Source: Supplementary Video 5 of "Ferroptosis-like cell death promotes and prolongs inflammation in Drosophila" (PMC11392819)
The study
The authors wound the epithelium of living Drosophila embryos, film the damaged tissue with fluorescent dyes and reporters, and ask what kind of cell death occurs and how macrophages respond to it.

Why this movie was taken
To follow lipid peroxidation live around a laser wound in the embryonic epithelium. The embryo was microinjected with the ratiometric dye BODIPY 581/591 C11, which labels membranes red and shifts to green where lipids are peroxidised. Genotype is not stated for this movie; no inhibitor is mentioned. Left: overview in merged red and green, with one tracked cell circled. Right: the circled cell magnified, apparently green channel alone (top) and merge (bottom). Frames are z-projections from a spinning disc confocal. The first frame is before laser ablation ("Pre-wound"); later times are minutes:seconds, up to 30:00. There are 32 frames; the exact interval is not stated. Scale bars 10 µm (left) and 2.5 µm (right).

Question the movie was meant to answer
Does the lipid peroxidation signal change in the epithelium after a laser wound, and if so where and when, including in the circled cell?

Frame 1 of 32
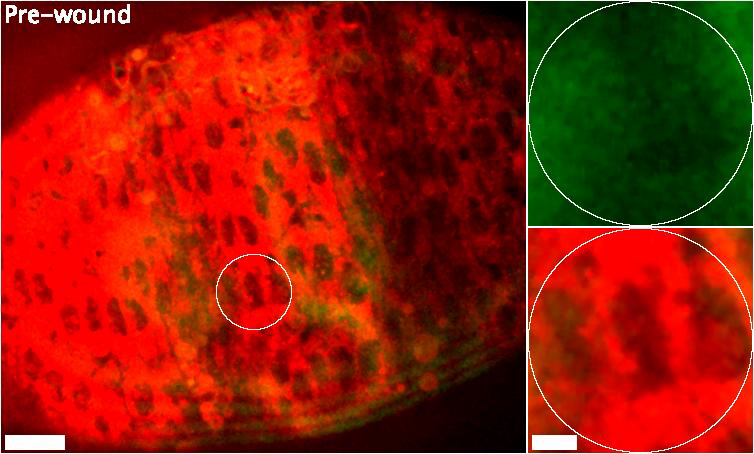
The epidermis of a Drosophila embryo is a single sheet of joined epithelial cells that seals the body, with macrophages patrolling beneath it. Its membranes contain polyunsaturated lipids, which iron and reactive oxygen species can turn into lipid peroxides. Glutathione- and thioredoxin-dependent enzymes and radical-trapping antioxidants normally keep this chain reaction in check. If they fail, peroxides build up, and in other systems unchecked peroxidation ruptures the plasma membrane, as in ferroptosis. The laser wound will test whether damaged epithelial cells lose that control, and whether they do so at once or only after a delay. BODIPY C11 reports this because its own oxidation, alongside that of the lipids, shifts its emission.

For now the sheet is intact, and the reduced form of the dye dominates. It fills the cells' membrane-rich cytoplasm and leaves dark ovals that are probably nuclei. The circled cell has such a dark, elongated centre, and its oxidised signal is weak and diffuse, so it shows little sign of peroxidation. Broad, blurred bands and loops of oxidised signal cross many cells without following their outlines, so they probably come from deeper, out-of-focus tissue such as the gut or yolk and not from peroxidation in the epidermis. Each cell is therefore best judged against its own baseline.

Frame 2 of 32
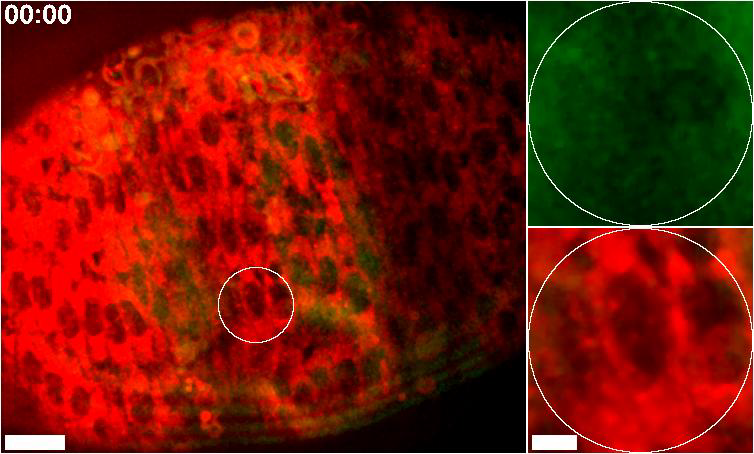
The epithelium has just been hit by the laser, and the first response here is mechanical and structural, with no burst of lipid peroxidation. Laser ablation ruptures cells within microseconds and releases tension in the sheet. Cells in the central epithelium have lost their regular pattern of nuclei; small dark holes and a clump rich in reduced dye lie there instead. The circled cell has moved about 2 µm while tissue farther off moved less than 1 µm, so most of its shift is local and probably recoil. Its nucleus now stands out as a broader, clearer oval.

The oxidised signal in that cell is slightly lower than before. The reduced dye has dimmed too, but so have distant epithelium and the background outside the embryo, by about a third, so this is mainly an imaging change and not membrane loss or dye oxidation. The wound's edge is not yet distinct. If these cells do peroxidise their lipids, the antioxidant defences must first be overwhelmed, which would take longer than the injury itself.

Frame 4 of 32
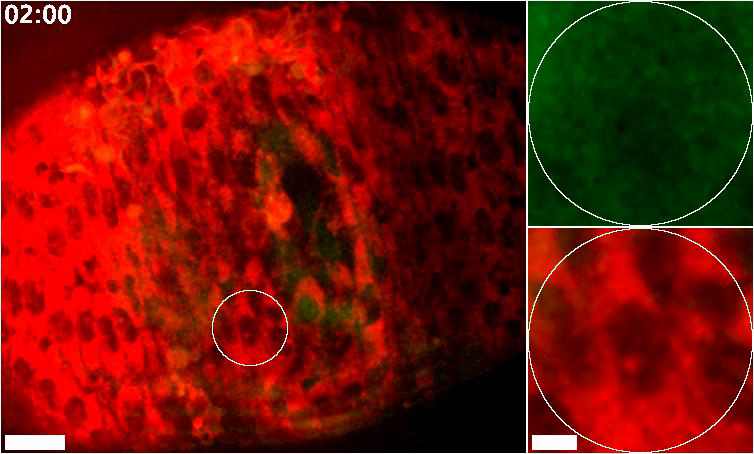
The wounded sheet is now opening: damaged epithelial cells are losing their membrane contents or pulling apart, and the tissue around them is retracting. Over two minutes a dark gap grows within the central epithelium to roughly 100 µm², and both dye forms fade there, which fits lost or displaced membrane rather than lipid oxidation. The circled cell travels about 4 µm further, away from the gap. Cells farther off also shift, but only by 1 to 2 µm, so the embryo is drifting while recoil adds the rest. In other Drosophila embryo wounds, such expansion releases tension before an actomyosin cable contracts the edge.

Rounded bodies beside the gap, probably damaged cells or fragments, keep much of their reduced dye. The circled cell's oxidised signal is no higher than before, so it shows no peroxidation yet. Its nucleus has become rounder and less sharply bounded, perhaps from lost tension or early swelling, though a change in focus could look similar. Structural damage is therefore running ahead of any detectable lipid peroxidation. In another embryo from this study, the membrane-impermeant dye SYTOX enters nuclei across the wound within about a minute, so some of these cells are probably already leaky.

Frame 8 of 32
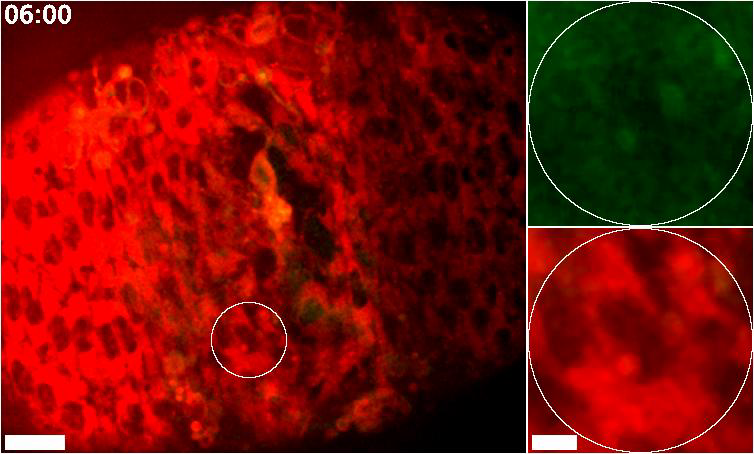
The wound has finished its elastic recoil, and the first tissue to gain oxidised dye is at the gap's edge. The circled cell drifts about 2 µm further, almost all in the first minute and about half of it shared with distant tissue, then holds its place, as expected when released tension is damped by viscous tissue. The main gap is largest at 3 minutes and less than half that size by 6, although the circled cell does not move back, so the gap is probably filling with cells or debris instead of closing from its edges. New cavities open beside it, so nearby damaged cells are probably still losing contents or detaching.

Joined bodies at the gap's edge carry fine processes and grow brighter in oxidised dye each minute from 3 to 6 minutes, while the blurred background around them fades. They could be dying epithelial cells beginning to peroxidise, or an arriving macrophage; the reduced dye is too bright there on this display to show a reciprocal fall, and without a cell marker their identity stays open.

Two small oxidised spots emerge in the circled cell by 5 to 6 minutes. One coincides with a spot already rich in reduced dye, so it may be a membrane-dense organelle or lipid droplet; the other has less reduced dye and is the better candidate. The rest of the cell stays at baseline.

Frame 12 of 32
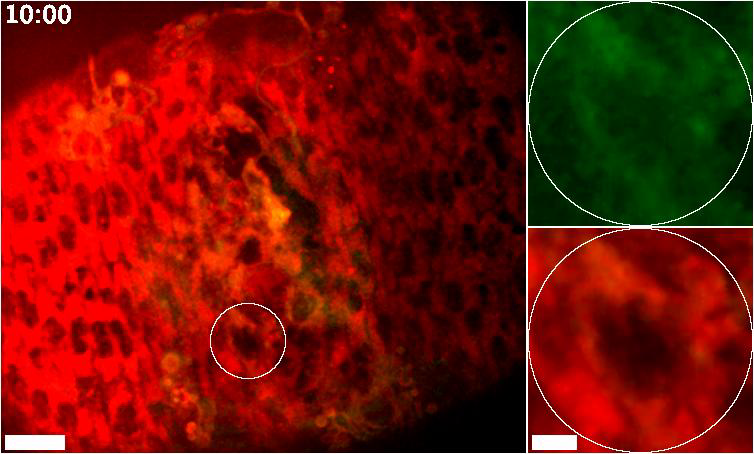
Lipid peroxidation now appears to be spreading through the damaged epithelium after a lag of several minutes. Oxidised dye rises in the tissue beside the gap, most clearly by 10 minutes, while cells far from the wound stay dominated by the reduced form. In other Drosophila embryos, laser wounding triggers a calcium flash that drives hydrogen peroxide release at the wound (PMC3629559), one possible source of oxidative stress here.

In the circled cell, the membrane-dense spot disappears by 8 minutes, so it was not a lasting peroxidation site. The better candidate peaks at 8 minutes and then dims. From 9 to 10 minutes a diffuse oxidised signal builds in the material around the nucleus. There the reduced form does not rise to match, so extra membrane alone is a poor explanation. The step at 10 minutes is partly shared by structures away from the wound, so some of it is imaging, but the contrast between the rim and the nucleus grows as well. Probably the cell's antioxidant defences are beginning to fail across its internal membranes, though one or two frames of increase need confirming.

The nuclear space becomes darker and sharper and widens, from about 10 to 14 µm² between 8 and 10 minutes, which could be swelling or refocusing. The main gap keeps shrinking. A smooth patch rich in reduced dye appears next to the circled cell by 10 minutes, perhaps a cell moving into the wound.

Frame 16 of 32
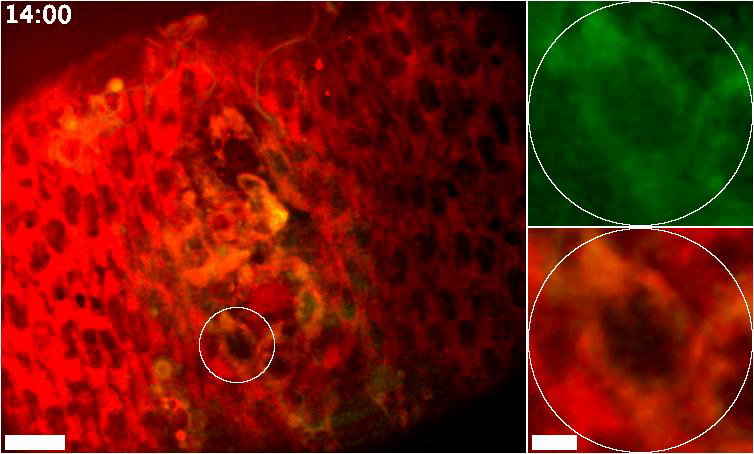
Lipid peroxidation in the circled cell is now sustained: the diffuse oxidised signal seen at 9 to 10 minutes keeps building around the nucleus and passes its own pre-wound level by about 13 minutes, while the reduced dye holds or falls around most of the rim. That reciprocal shift is what dye oxidation should give, and it strengthens the earlier guess that antioxidant defences are failing. Because the rise is broad, it fits a chain reaction spreading through internal membranes. The discrete spots come and go, so the earlier "better candidate" was not a stable initiation site.

A fainter oxidised haze also appears over the nuclear space, probably from membranes above or below it in the projection. The cell still surrounds a recognisable nucleus, so it shows no clear rupture, but an intact outline does not exclude small leaks.

Other cells near the wound oxidise unevenly: the patch rich in reduced dye stays next to the circled cell without oxidising visibly. Distant epithelium stays mostly reduced. Meanwhile the main gap has almost disappeared as tissue, debris or macrophages fill it. In another embryo from this study, labelled macrophages gather at the wound over the same minutes. Filling is not closure, and the damaged cells inside continue to peroxidise.

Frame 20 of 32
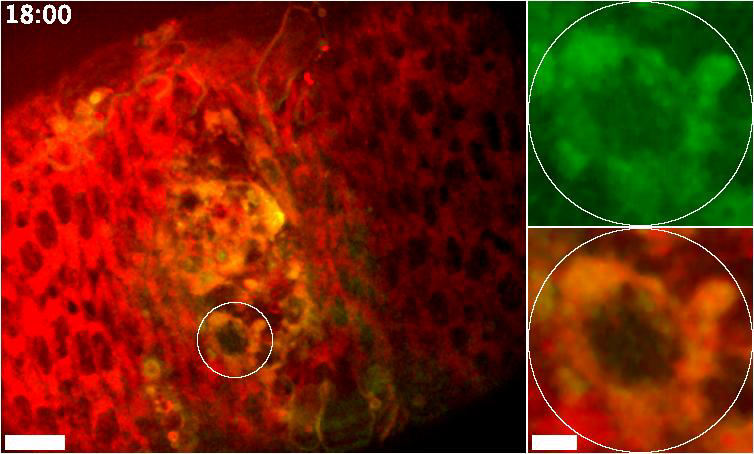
Lipid peroxidation in the circled cell is intensifying and now surrounds the nucleus. The oxidised signal climbs through most of these four minutes, and the perinuclear material becomes an almost continuous oxidised ring. The steepest steps, at 15 to 16 minutes, are larger here than elsewhere, but tissue well away from the cell brightens in the same frames, so part of each step is probably imaging and the trend is the safer evidence. Such a rise fits a chain reaction outrunning antioxidant repair, probably across the ER and other internal membranes.

Not all of it is chemistry. Where the rim thickens and a rounded lobe appears beside the nucleus from 16 minutes, both dye forms are strong, so membrane is also gathering there. The lobe could be a bleb or part of a neighbour. The haze over the nucleus gains oxidised signal with little reduced dye, which is better evidence for oxidation.

The nuclear space enlarges by about a fifth and becomes sharper, consistent with swelling, yet it remains enclosed, without visible rupture. Nearer the wound centre, the vacuole-filled mass also oxidises further and the last of the main gap fills in by about 15 minutes; the mass could be dying epithelium or macrophages loaded with debris. Distant epithelium remains mostly reduced, so strong peroxidation is still localised to the wound region.

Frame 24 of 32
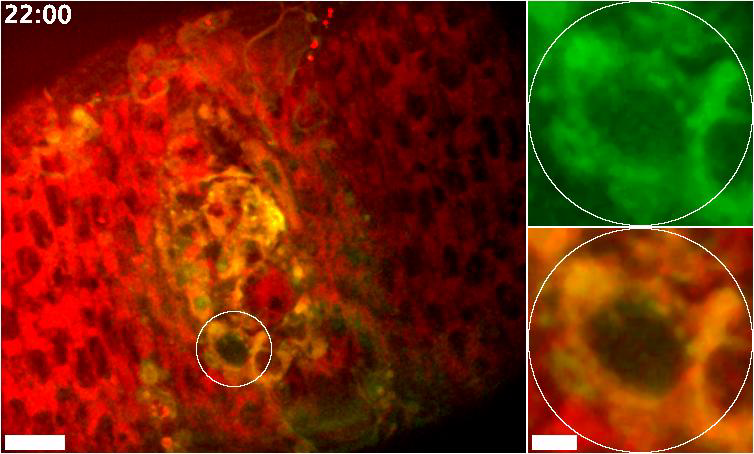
The circled cell continues to peroxidise its membranes, now as a slow climb: between 18 and 22 minutes the oxidised signal strengthens gradually all around the nucleus. It gains on the reduced dye in every part of the rim, thin or thick, although the reduced dye itself holds or rises, so membrane is probably still gathering there as well. Antioxidant repair is probably still being outpaced. The nuclear space widens slightly, to about 18 µm², and stays enclosed. Osmotic swelling through small membrane pores is known in ferroptotic cells (PMC8167089) and would fit, but nothing here reports leakage; this cell is not visibly ruptured.

The rounded lobe beside it lengthens into a strand, and from 20 minutes that strand borders a second dark, round space. This makes an isolated bleb less likely; the lobe is more probably the edge of a neighbouring cell or vacuole.

In the wound, the oxidised mass becomes more net-like, with strands around distinct cavities, as vacuolating debris or debris-laden macrophages might. The body rich in reduced dye next to the circled cell, partly hidden at 18 to 19 minutes, is distinct again at 20 minutes, enlarges and shows a dark centre like a nucleus. A less damaged cell or an arriving macrophage would look like this, showing that oxidation varies even between close neighbours here.

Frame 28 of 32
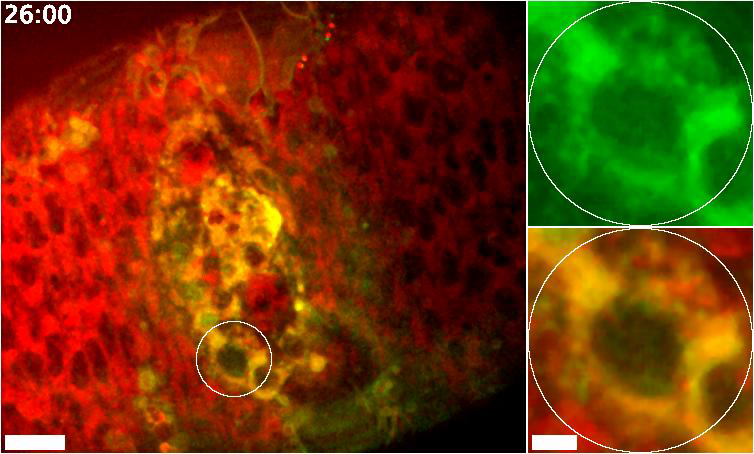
The circled cell is still peroxidising, and the largest gains are now in patches. Oxidised signal rises by about 25 to 30 percent in the thick part of the rim and in the strand bordering the neighbouring dark space, against about 10 to 20 percent elsewhere. The oxidised-to-reduced balance, however, shifts almost all round the nucleus, so the thinner rim is oxidising too. The bright patches probably combine peroxidation with extra membrane: reduced dye also rises in parts of them, and the strand broadens abruptly between 25 and 26 minutes, as folding or gathering membrane would.

A weaker oxidised signal is now rising in the well-loaded epithelium on one side of the wound as well, where it picks out cell rows and nuclei while the reduced dye dims. This could be mild peroxidation beyond the wound or dye oxidised by the imaging light; it remains far below the wound. The poorly loaded epithelium on the other side shows no rise, but a small one could fall below the display floor.

The nucleus remains enclosed, with no visible rupture. In the wound, the oxidised mass resolves into rounder cavities, consistent with continuing vacuolation. The body rich in reduced dye persists within it, and a second becomes more distinct near the remaining upper cavity. These could be less damaged cells, macrophages or engulfed material, so oxidation remains cell-specific or compartment-specific.

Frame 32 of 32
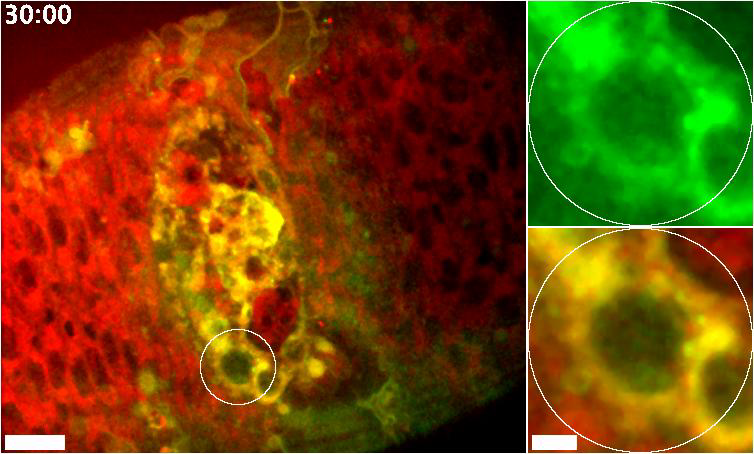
The circled cell is still strongly peroxidised at 30 minutes, so its antioxidant defences have probably not regained control. Oxidised dye rises until 29 minutes, by about a fifth and fairly evenly around the nucleus, with the reduced dye nearly steady. It pauses in the last minute, but so does the whole field, so this is not evidence of a plateau. A small oxidised ring, roughly 1.5 µm across, becomes distinct in or beside the cell's periphery by 29 minutes and is still there at 30. It could be a vacuole or swollen organelle. The nuclear space is now almost circular, about 5 µm across, and enclosed, so rupture is still not visible, although this dye does not test membrane integrity.

The vacuolated wound mass oxidises further, while the adjoining body rich in reduced dye does not follow. The well-loaded epithelium on one side of the wound gains a weak oxidised signal in these minutes too, so the difference from the wound is one of degree, and general dye oxidation by the imaging light cannot be excluded as a contributor. Overall, peroxidation here is delayed, progressive and strongest in the wound. That fits ferroptosis, but without an inhibitor or death marker this movie cannot establish it.

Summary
The embryonic epidermis is a sealed sheet whose unsaturated membrane lipids are normally protected by antioxidants. Laser damage first disrupted it mechanically: by 2 minutes a gap had opened and the circled cell had been displaced by recoil added to embryo drift, with no rise in its oxidised dye. Recoil had finished by about 3 minutes. Bodies at the gap's edge then gained oxidised dye from about 4 minutes. From 9 to 10 minutes, oxidised dye built up around the circled cell's nucleus. It formed a nearly continuous ring by 18 minutes and kept rising to 29 minutes. Reduced dye held or fell around most of the rim until 14 minutes; later it held or rose in thicker parts, but the oxidised form still gained on it all round, as expected if peroxidation was outpacing antioxidant repair. Near the wound centre, a mass of damaged cells, debris or macrophages also oxidised and became vacuolated, while the gap filled in by about 15 minutes. Distant epithelium stayed mainly reduced, with a weak late rise on one side. The circled nuclear space became round and about doubled in area, yet remained enclosed, so membrane lipids oxidised over many minutes without visible rupture of this cell.

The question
Yes: lipid peroxidation rises around the wound after a lag. The circled cell's oxidised signal is low before wounding (frame 1) and lower still at 2 minutes (frame 4). Its sustained rise starts at about 9 to 10 minutes (frames 11 and 12), passes the pre-wound level by 13 (frame 15) and grows through 22 and 29 (frames 24 and 31), mainly around the nucleus and at its border with a neighbour. The gap-edge bodies rise earlier, between 3 and 6 minutes (frames 5 to 8). The movie answers where and when clearly for this embryo, but the cause only partly. Gathering membrane, field-wide brightness steps, focus changes and possible oxidation of the dye by the imaging light affect the signal, the overview hides low oxidised levels, and there is no unwounded control, inhibitor or death marker. In another embryo from this study SYTOX enters wound nuclei within about a minute, so some cells may leak before they visibly peroxidise. Ferroptosis is consistent but unproven.

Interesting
A body rich in reduced dye sits near the circled cell from about 10 minutes, partly hidden at 18 to 19, and against the strongly oxidised mass to the end. It enlarges and shows a dark centre like a nucleus. It may be an arriving macrophage or surviving cell with better antioxidant defence, or a compartment that loads the dye differently. I am confident of the contrast, not the identity; macrophage and epithelial markers, with a second peroxidation probe, would test it.

The circled cell's nuclear space first rounds, mostly within 2 minutes, and then swells from about 10 to 20 µm² between 8 and 23 minutes, alongside oxidation. The rounding could reflect lost tension; the swelling could be osmotic, as in ferroptotic cells with small membrane pores (PMC8167089). Confidence is moderate, because focus changes too. Nuclear and membrane reporters with a membrane-impermeant dye, followed in three dimensions beyond 30 minutes, would separate these.

The wound mass becomes a network of oxidised walls around cavities. Dying cells may be vacuolating, or macrophages may be filling with oxidised debris, which could burden their own membranes. Labelled macrophages fill the wound from about 10 to 15 minutes in another embryo from this study, so they are plausible contributors here. The pattern is clear but its source is uncertain; labelled macrophages, phagosome markers and embryos lacking macrophages would distinguish them.

